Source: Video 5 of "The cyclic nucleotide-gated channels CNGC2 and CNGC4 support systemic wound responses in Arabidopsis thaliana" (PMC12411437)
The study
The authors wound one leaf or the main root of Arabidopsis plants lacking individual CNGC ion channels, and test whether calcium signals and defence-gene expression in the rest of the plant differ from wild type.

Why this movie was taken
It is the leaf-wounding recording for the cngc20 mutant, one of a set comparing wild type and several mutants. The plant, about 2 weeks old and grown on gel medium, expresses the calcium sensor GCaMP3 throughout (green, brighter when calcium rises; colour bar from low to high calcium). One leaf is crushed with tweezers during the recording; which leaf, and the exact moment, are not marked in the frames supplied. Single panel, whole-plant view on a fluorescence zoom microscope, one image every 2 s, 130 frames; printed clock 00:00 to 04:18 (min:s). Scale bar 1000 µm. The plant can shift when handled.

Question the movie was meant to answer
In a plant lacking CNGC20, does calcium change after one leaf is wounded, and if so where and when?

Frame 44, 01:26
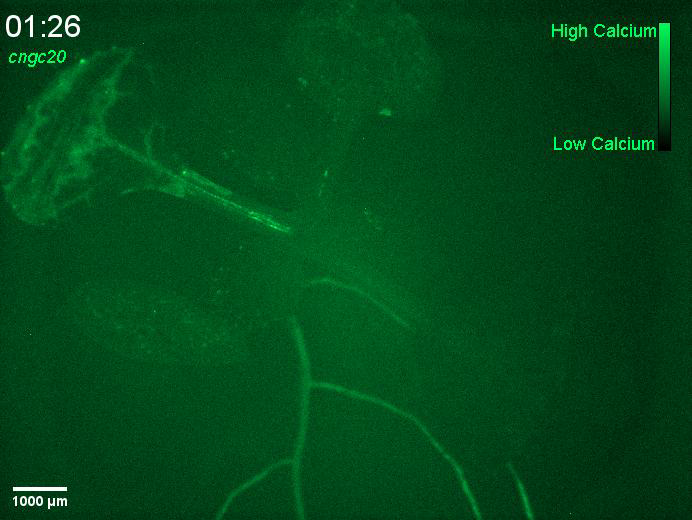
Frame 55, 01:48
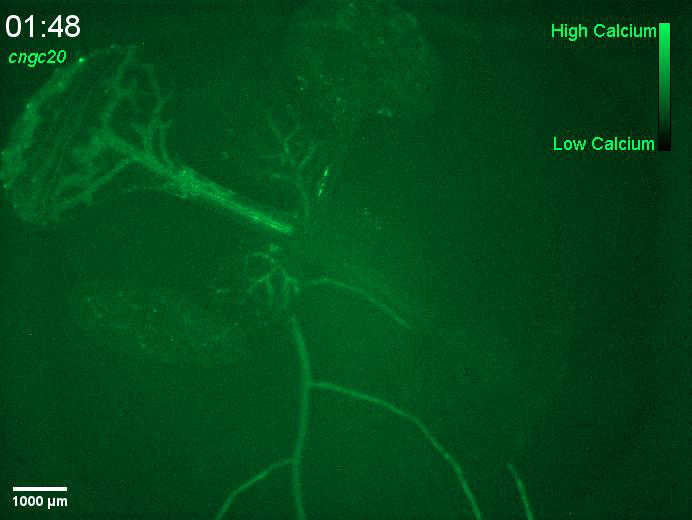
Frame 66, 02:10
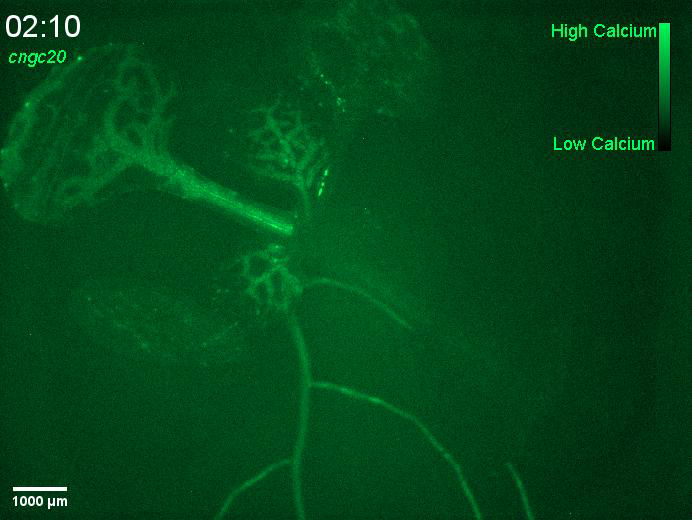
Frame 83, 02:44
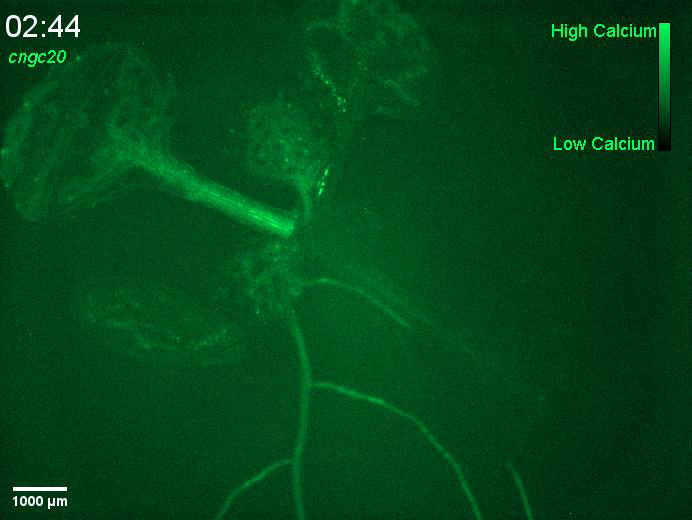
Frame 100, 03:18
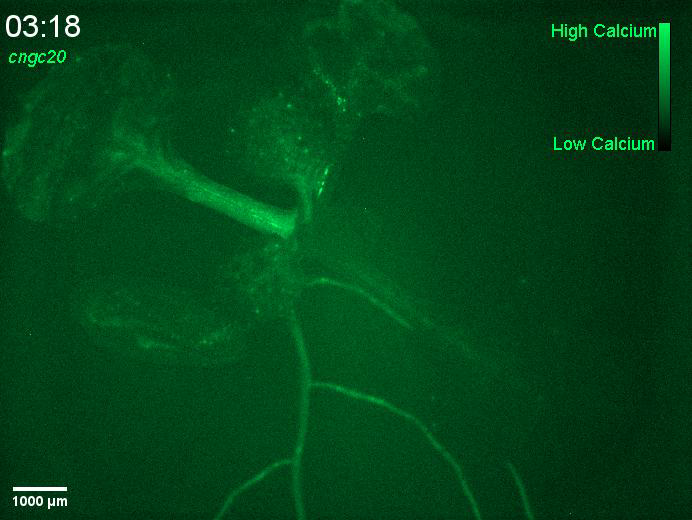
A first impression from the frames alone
Two-part petiole response: narrow vascular threads first, then a broader, stronger rise that outlasts the wounded blade. Frames: thin beaded threads light near the shoot end by about 01:20 to 01:34. The full petiole width then brightens, is strongest around 02:44 to 03:18, and is still bright at 04:18 when the blade has almost faded. The petiole lay dim in the same position before the front arrived. Inference: a fast event in or beside the veins is followed by slower recruitment of surrounding parenchyma or cortex, with prolonged influx or slow removal there. The wild-type movie reportedly has a long-lasting petiole too, so this is probably not caused by loss of CNGC20, but the background does not explain it.

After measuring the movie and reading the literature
Calcium spreads sideways through the wounded leaf's stalk
In five of five movies, each of one plant (wild type and four channel mutants), calcium in the stalk of a crushed leaf rose first along thin central strands and then, far more slowly, outward toward the edges, and it stayed high after the blade had largely faded.

What these movies cannot show comes first. Each genotype is one plant, the sensor reports intensity only and is expressed everywhere, so tissue identity, messenger and any effect of a mutation are untested.

What is seen is clear. When this leaf was crushed, its petiole lay dim and in place. Within seconds two thin threads lit up, the signal moving shootward at roughly 220 µm/s. They reached a first maximum at 01:36, dipped and were then overtaken by a broader rise. The further a point lies from the threads, the later it reaches half its own maximum, with a front creeping outward at about 2-3 µm/s for the proximal petiole. Cutting each petiole into three lengths and two sides gives this order in 30 of 30 half-profiles from five movies: cngc20, wild type, cngc19-1, cngc2-1 and cngc4-1. Unwounded petioles in four of these movies hardly change.

Glare from bright threads predicts much less than is seen on nine of ten flanks; one cngc2-1 flank is barely above it. In cngc20 the threads lose contrast as the flanks rise, so the 'stronger' later phase is chiefly broad tissue. Roots sharpen gradually, so slight focus drift exists, but drift in position is at most 1.4 px.

The petiole also outlasts the blade. At frame 125 its brightest pixels keep 67-100% of peak against 11-30% for the blade, in five of five. This is not a flat plateau: the central line declines, and cngc4-1 declines most.

The first reader's sequence therefore holds, and loss of CNGC20 is not needed for it. 'Parenchyma or cortex', and prolonged influx against slow removal, remain inference. The clear dip between phases is peculiar to one movie in five.

The nearest work I opened, Bellandi and colleagues, describes fast vascular waves and slow waves leaving veins, explained by bulk flow and diffusion of amino acids. Distances and times here are of the same order, though I did not fit a diffusion law, and a pressure account remains open. The source paper describes vein-to-tissue spread in systemic leaves; its Figure 3A shows this petiole thin and then broad without comment. What is left as new is the place, the wounded leaf's own petiole, and its persistence.

Outward spread also occurs in cngc2-1 and cngc4-1, two of two movies. The paper reports reduced, not absent, spread in their distant leaves, so this does not contradict it. It is only a reason to measure the deposited replicates.

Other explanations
1. Focus drift, settling or swelling (about 5%). For: handling, roots sharpen by about 10-20%. Against: drift at most 1.4 px in this movie (registration not done in the others), order on both sides in 5 of 5 movies, quiet unwounded petioles in 4 movies.
2. Glare from bright threads (about 3%). For: the small early flank rise fits glare, and 1 of 10 flanks (cngc2-1) hardly exceeds it. Against: 9 of 10 exceed it, by 1.9-fold or more where the early ratio is positive.
3. Pressure (poroelastic) rather than chemical spread: a mechanism inside the best explanation, proposed in print, not separable here.
4. Second axial wave instead of radial spread (about 5%). For: the +8 px flank starts about 22 s later at the shoot end in cngc20. Against: centre-to-edge order in each axial third (30 of 30), and no clean axial order at -6 px.
5. Loss of CNGC20 as cause: rejected, present in the Col-0 movie.
6. Direct petiole injury adding to the plateau (about 15% as contributor). For: very bright spots at the distal petiole in frames 34-40 in cngc20. Against: proximal petiole was dim after the crush; persistence in 5 of 5.

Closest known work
PMC9586480 (Bellandi 2022, passages opened) is nearest: fast vascular waves, then slower distal waves leaving veins and slowing with time, attributed to amino acids and GLR3.3. Same: order, geometry, order of magnitude of both speeds. Left as new: measured across the petiole of the wounded leaf itself, and a petiole signal outlasting the wounded blade.
PMC12411437 (source, passages and figures opened): same sequence in systemic leaves after root wounding. Left as new: petiole of the wounded leaf.
PMC12054841 (poroelastic model, passages opened): alternative mechanism.
PMC11850895 (glutathione, passages opened): lanthanum on the petiole blocks systemic calcium; no cross-petiole profile in the passages read.
PMC6778210: seen in reference lists only, not opened.

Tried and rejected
CNGC20-specific effect: rejected, present in Col-0. Drift, saturation, background as main cause: rejected in this movie. Glare alone: rejected for 9 of 10 flanks, not for one in cngc2-1. Universal dip between phases: rejected, clear in 1 of 5. Thread-driven stronger second phase: rejected for cngc20, but in cngc19-1 thread contrast rises again from 6 to 21. Uniform plateau: rejected, cores fall to 0.63-0.92 of peak at frame 125 and cngc4-1 falls further. Clean axial second wave: not established. Diffusion law: not fitted. Literature searches found no radial petiole profile, but many key papers may be outside the open collection.

